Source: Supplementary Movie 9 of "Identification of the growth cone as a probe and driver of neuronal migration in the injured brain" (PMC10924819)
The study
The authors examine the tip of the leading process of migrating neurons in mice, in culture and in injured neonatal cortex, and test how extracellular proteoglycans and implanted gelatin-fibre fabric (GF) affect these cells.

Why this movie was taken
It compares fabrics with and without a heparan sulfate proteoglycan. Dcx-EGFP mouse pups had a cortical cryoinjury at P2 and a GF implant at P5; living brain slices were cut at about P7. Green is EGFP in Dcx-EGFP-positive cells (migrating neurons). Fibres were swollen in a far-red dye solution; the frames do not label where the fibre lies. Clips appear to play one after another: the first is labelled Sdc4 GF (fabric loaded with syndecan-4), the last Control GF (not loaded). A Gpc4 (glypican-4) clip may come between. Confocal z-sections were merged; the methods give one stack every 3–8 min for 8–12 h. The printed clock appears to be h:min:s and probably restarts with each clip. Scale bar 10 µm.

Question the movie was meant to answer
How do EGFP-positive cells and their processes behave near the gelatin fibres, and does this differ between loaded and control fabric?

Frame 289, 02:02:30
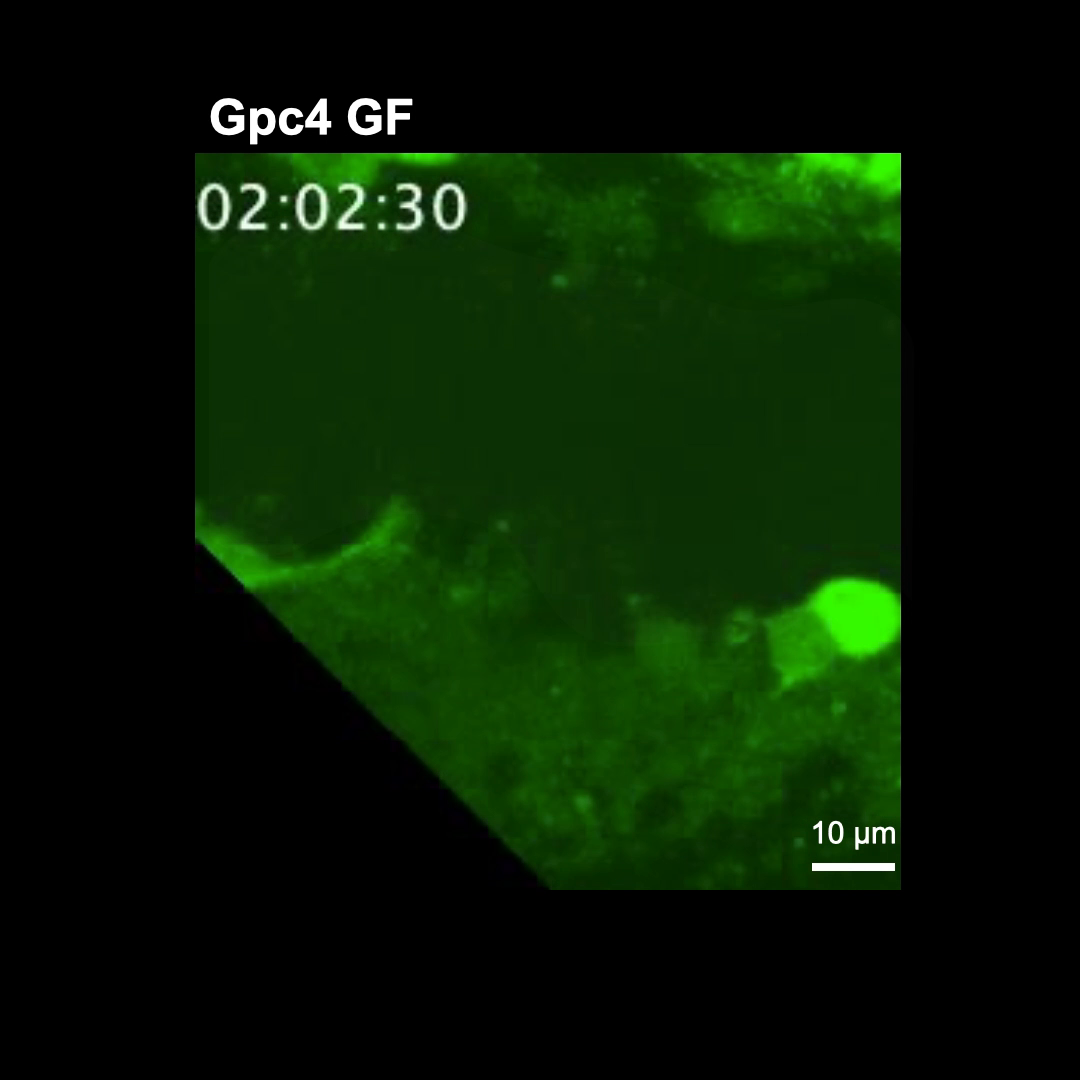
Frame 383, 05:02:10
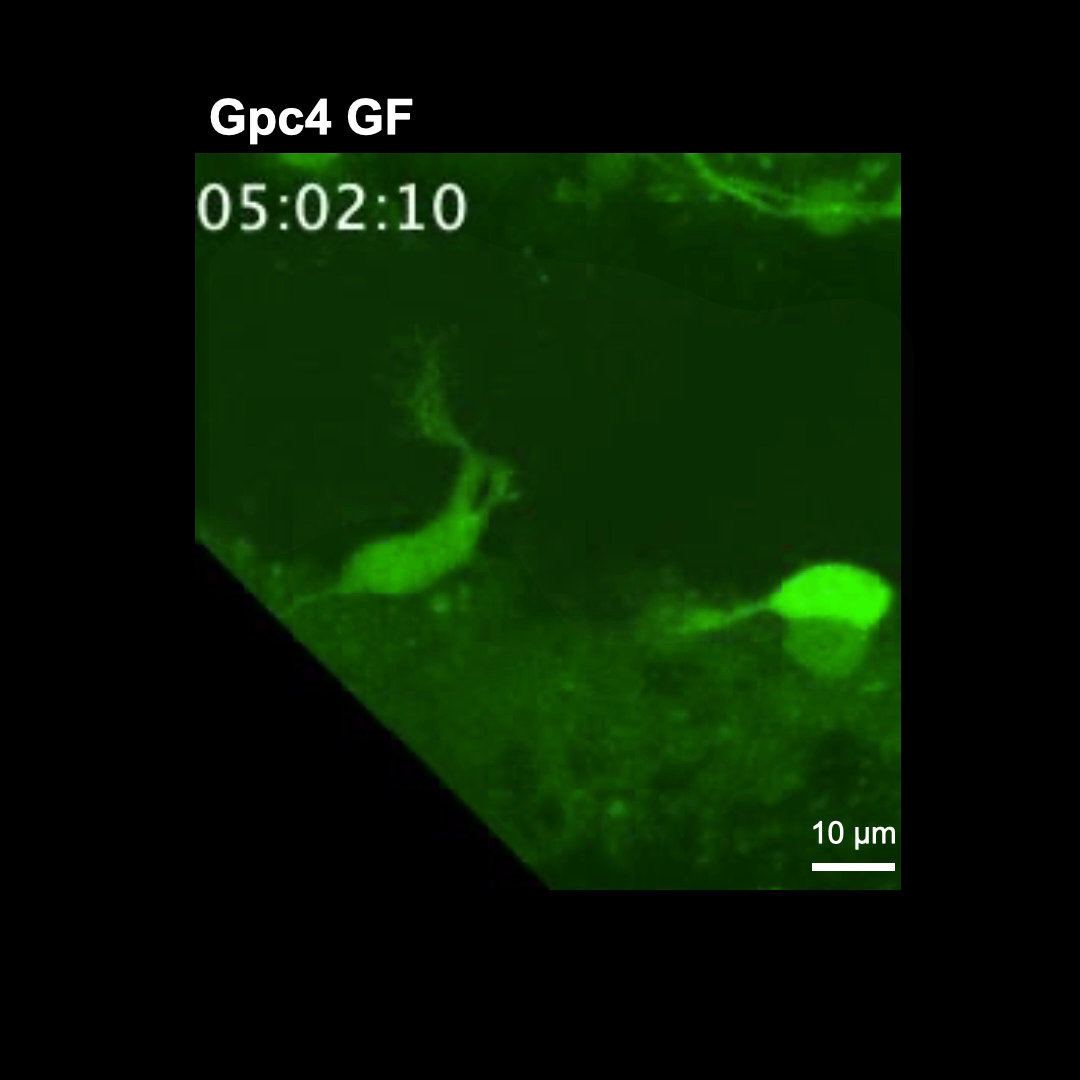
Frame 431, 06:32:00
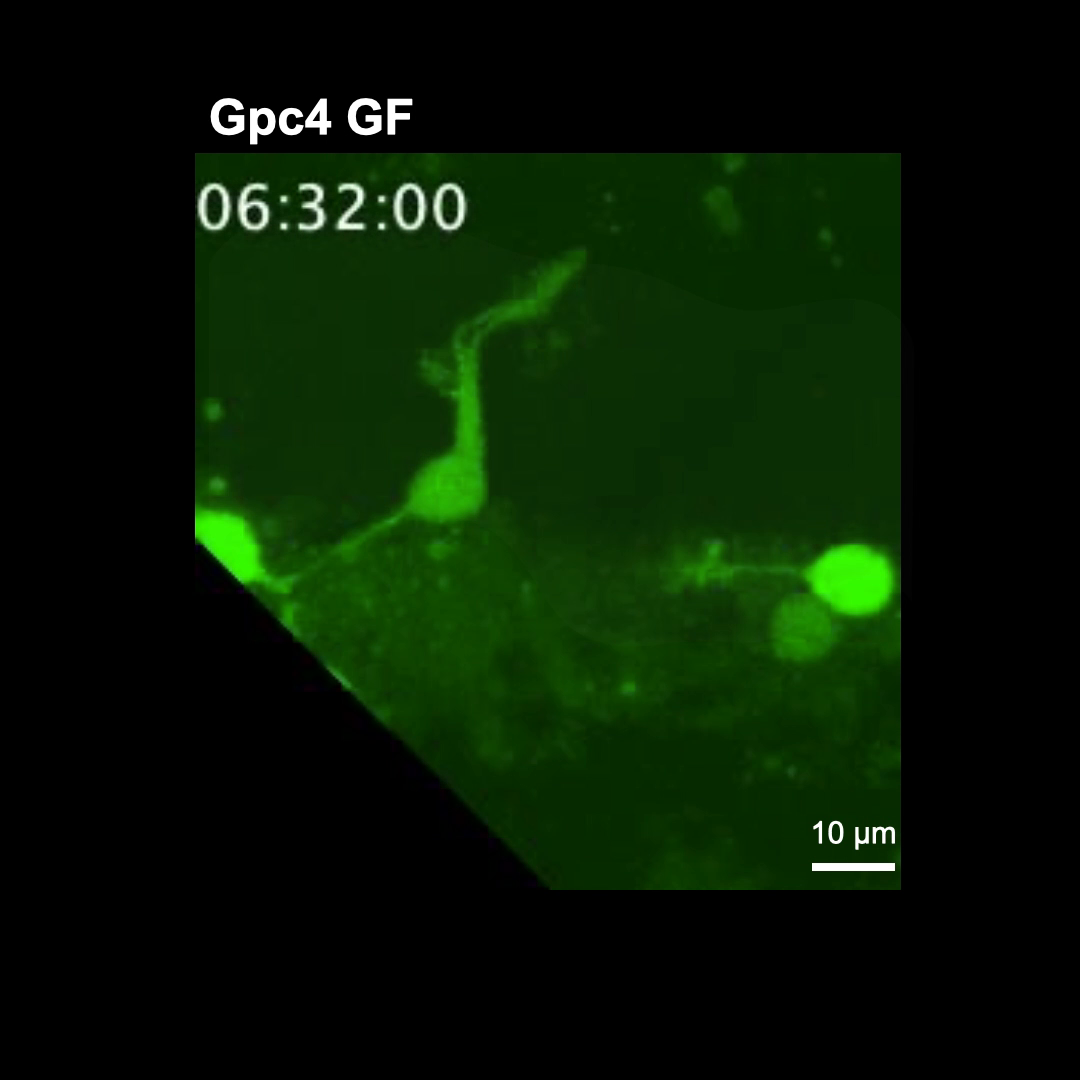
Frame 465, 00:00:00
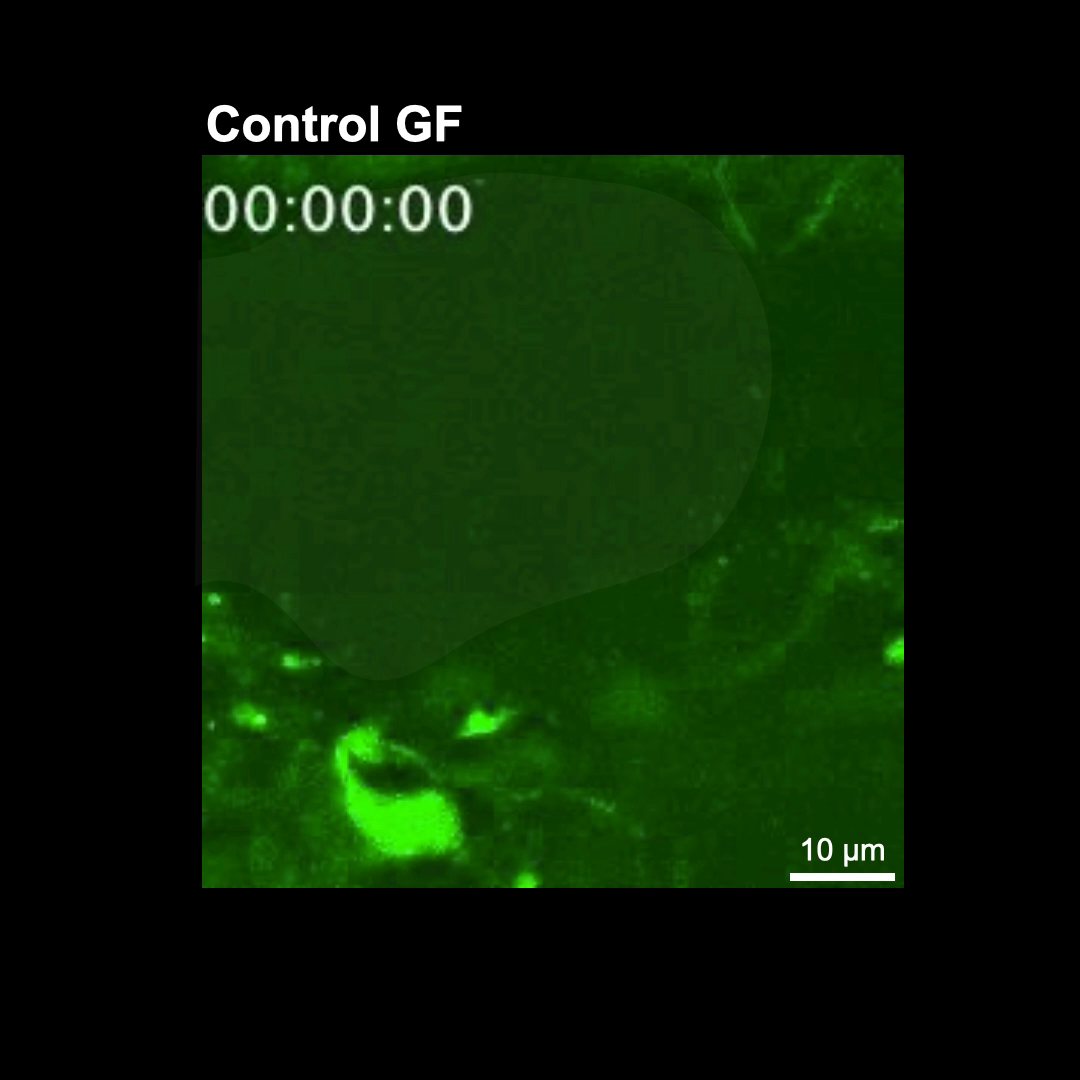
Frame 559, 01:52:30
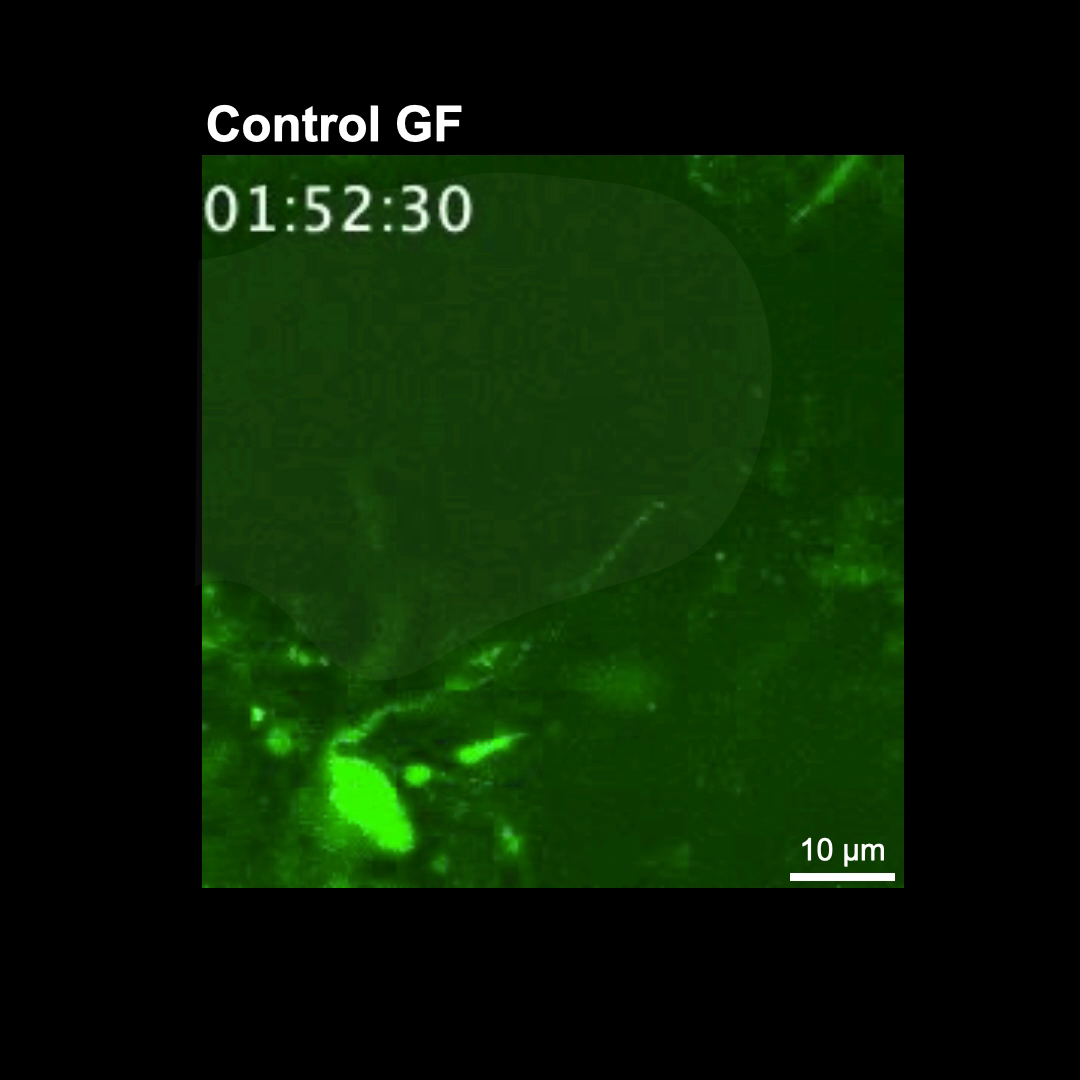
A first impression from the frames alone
A leader-follower pair linked by a process, with a fork at the contact. Seen: by 05:51 the strand behind the migrating neuron joins a much brighter cell, more of which enters the field by 06:32, when a short fork is visible beside the junction. Inference: the strand may be the leader's trailing process, the follower's leading process, or both. Dcx-positive cells are known to migrate in chains, so the fibre might be colonised by physically linked cells rather than independently. The fork would fit a follower tip choosing between the leader's track and the tissue.

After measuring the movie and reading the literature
Migrating neuron's tail meets a second neuron
In one slice, a young neuron moving onto an implanted gelatin fibre has a thin tail that for about an hour runs to a much brighter second neuron at the picture's edge, but the slice is sliding and the recording ends too soon to tell whether the second neuron follows it.

What could not be tested comes first: merged z-planes cannot show touching membranes, and the clip ends 65 min after the join, with most of the second cell off screen. This is one pair in one clip.

In the Gpc4 clip a dim Dcx-EGFP neuron moves onto the fibre. By frames 363-367 a thin tail leaves the rear of its soma. A much brighter cell appears at the oblique field edge at 389, and from 397, 24 min earlier than the reader said, the tail runs into a short process of that cell and then kinks there. The tail's near part is therefore most simply the dim neuron's trailing process (inference). The strand is above strand-free control paths at 9 of 9 time points. An apparent gap at 427 in the first trace is only the weakest point in this test. Brightness dips between the two cells at 7 of 9 points, which suits two processes meeting but does not prove it. The fork is a spur at 419 and a detached, blocky blob at 431, absent at 423 and 427; it cannot carry a reading as a tip choosing a path.

Does the second cell follow? Its front enters by 5.3 µm from 389 to 431, while the nearest tissue slides in the same direction by 2.3-3.75 µm and all patches by 2.0-6.1 µm. While joined (397-431) the front gains 4.4 µm against 1.0-2.1 µm of sliding, and in two steps it advances when tissue does not. So sliding alone is disfavoured, and some advance or spreading of the bright cell is likely. Against following, the distance from dim soma to contact goes 26, 18, 22 µm with no steady approach, front motion tends to go with sliding (r = 0.62, p = 0.09 by rank), and a change of shape or focus would look the same.

Elsewhere, Movie 5 shows linked neurons in injured cortex without a fibre; Movie 8 is too crowded; the Sdc4 and Control clips show no such pair in frames sampled. Linked neurons thus do not need the fibre, and no treatment effect can be claimed.

The paper uses the clip for growth-cone extension; Supplementary Figs 6 and 7 measure no cell-cell link. Contact and chain migration of these neurons in injured cortex are established (PMC13542502; PMC11178813).

Conclusion: a tail-to-cell join is real in projection; leader and follower are not shown. Sparse two-colour labelling with the z-stack kept would settle it.

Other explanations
1. True leader-follower pair, about 27%. For: from 397 to 431 the bright front gains 2.3-3.4 µm more than the nearest tissue, and it advances in two steps when tissue does not; V-SVZ neurons form chains in injured brain. Against: no steady approach to the dim soma; only the front is in view, so a change of shape or focus would look the same; ends 65 min after the join.
2. Overlap in projection, cells in different planes, about 15%. For: 25-40 planes 1.2-1.8 µm apart are merged; weakest signal at 427. Against: strand present in 9 of 9 points and kinked at the bright process.
3. Strand wholly the bright cell's leading process, about 3%. Against: it was at the dim soma's rear before the join.
4. Entry by sliding alone (a sub-question that cuts across the above): disfavoured for 397-431 by a check, not excluded given patch-to-patch spread (2.0-6.1 µm) and moderate correlations (0.24-0.89).
5. Fork as a tip choosing a path: not supported; seen at 2 time points, looking different, near the compression limit. Filopodium, overlying process or compression are possible.

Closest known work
Nearest: PMC13542502 (passages opened), iScience 2026. Same: Dcx-EGFP neonatal cortical injury; neuroblasts in chains in explant culture move faster than single ones; adherens-junction puncta at neuroblast-neuroblast contacts, more frequent where leading processes are involved. Differs: focus on OPC-neuroblast contact, no gelatin fibre.
PMC11178813 (passages opened), EMBO Mol Med 2024: new neurons form chains into injured brain using each other as scaffolds, adhesion measured by electron microscopy. Differs: no fibre implant, no tail-to-second-cell join followed live in the passages read.
PMC7838331 (passages opened), review: chain migration, PSA-NCAM, trailing-process retraction.
PMC11178874, PMC4333314: search listings only.
Left as new: only the setting, one such join beside a Gpc4-loaded gelatin fibre.

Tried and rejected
Region-wide phase correlation gave false locks of tens of pixels. Patches reaching the black oblique edge gave shifts along the edge; replaced by edge-masked patches inside the field. Soma-core tracking as a test of whether the join changes the leader's speed: core jumps of up to 10 µm from shape change and sliding make it unusable. My earlier reading of a gap at 427 as a separation did not survive a test against strand-free paths. My earlier view that sliding explains most of the entry was too strong: it fails for 397-431. Whether the bright cell is the one that left the field earlier, lower down, cannot be tested because it is off screen in between.

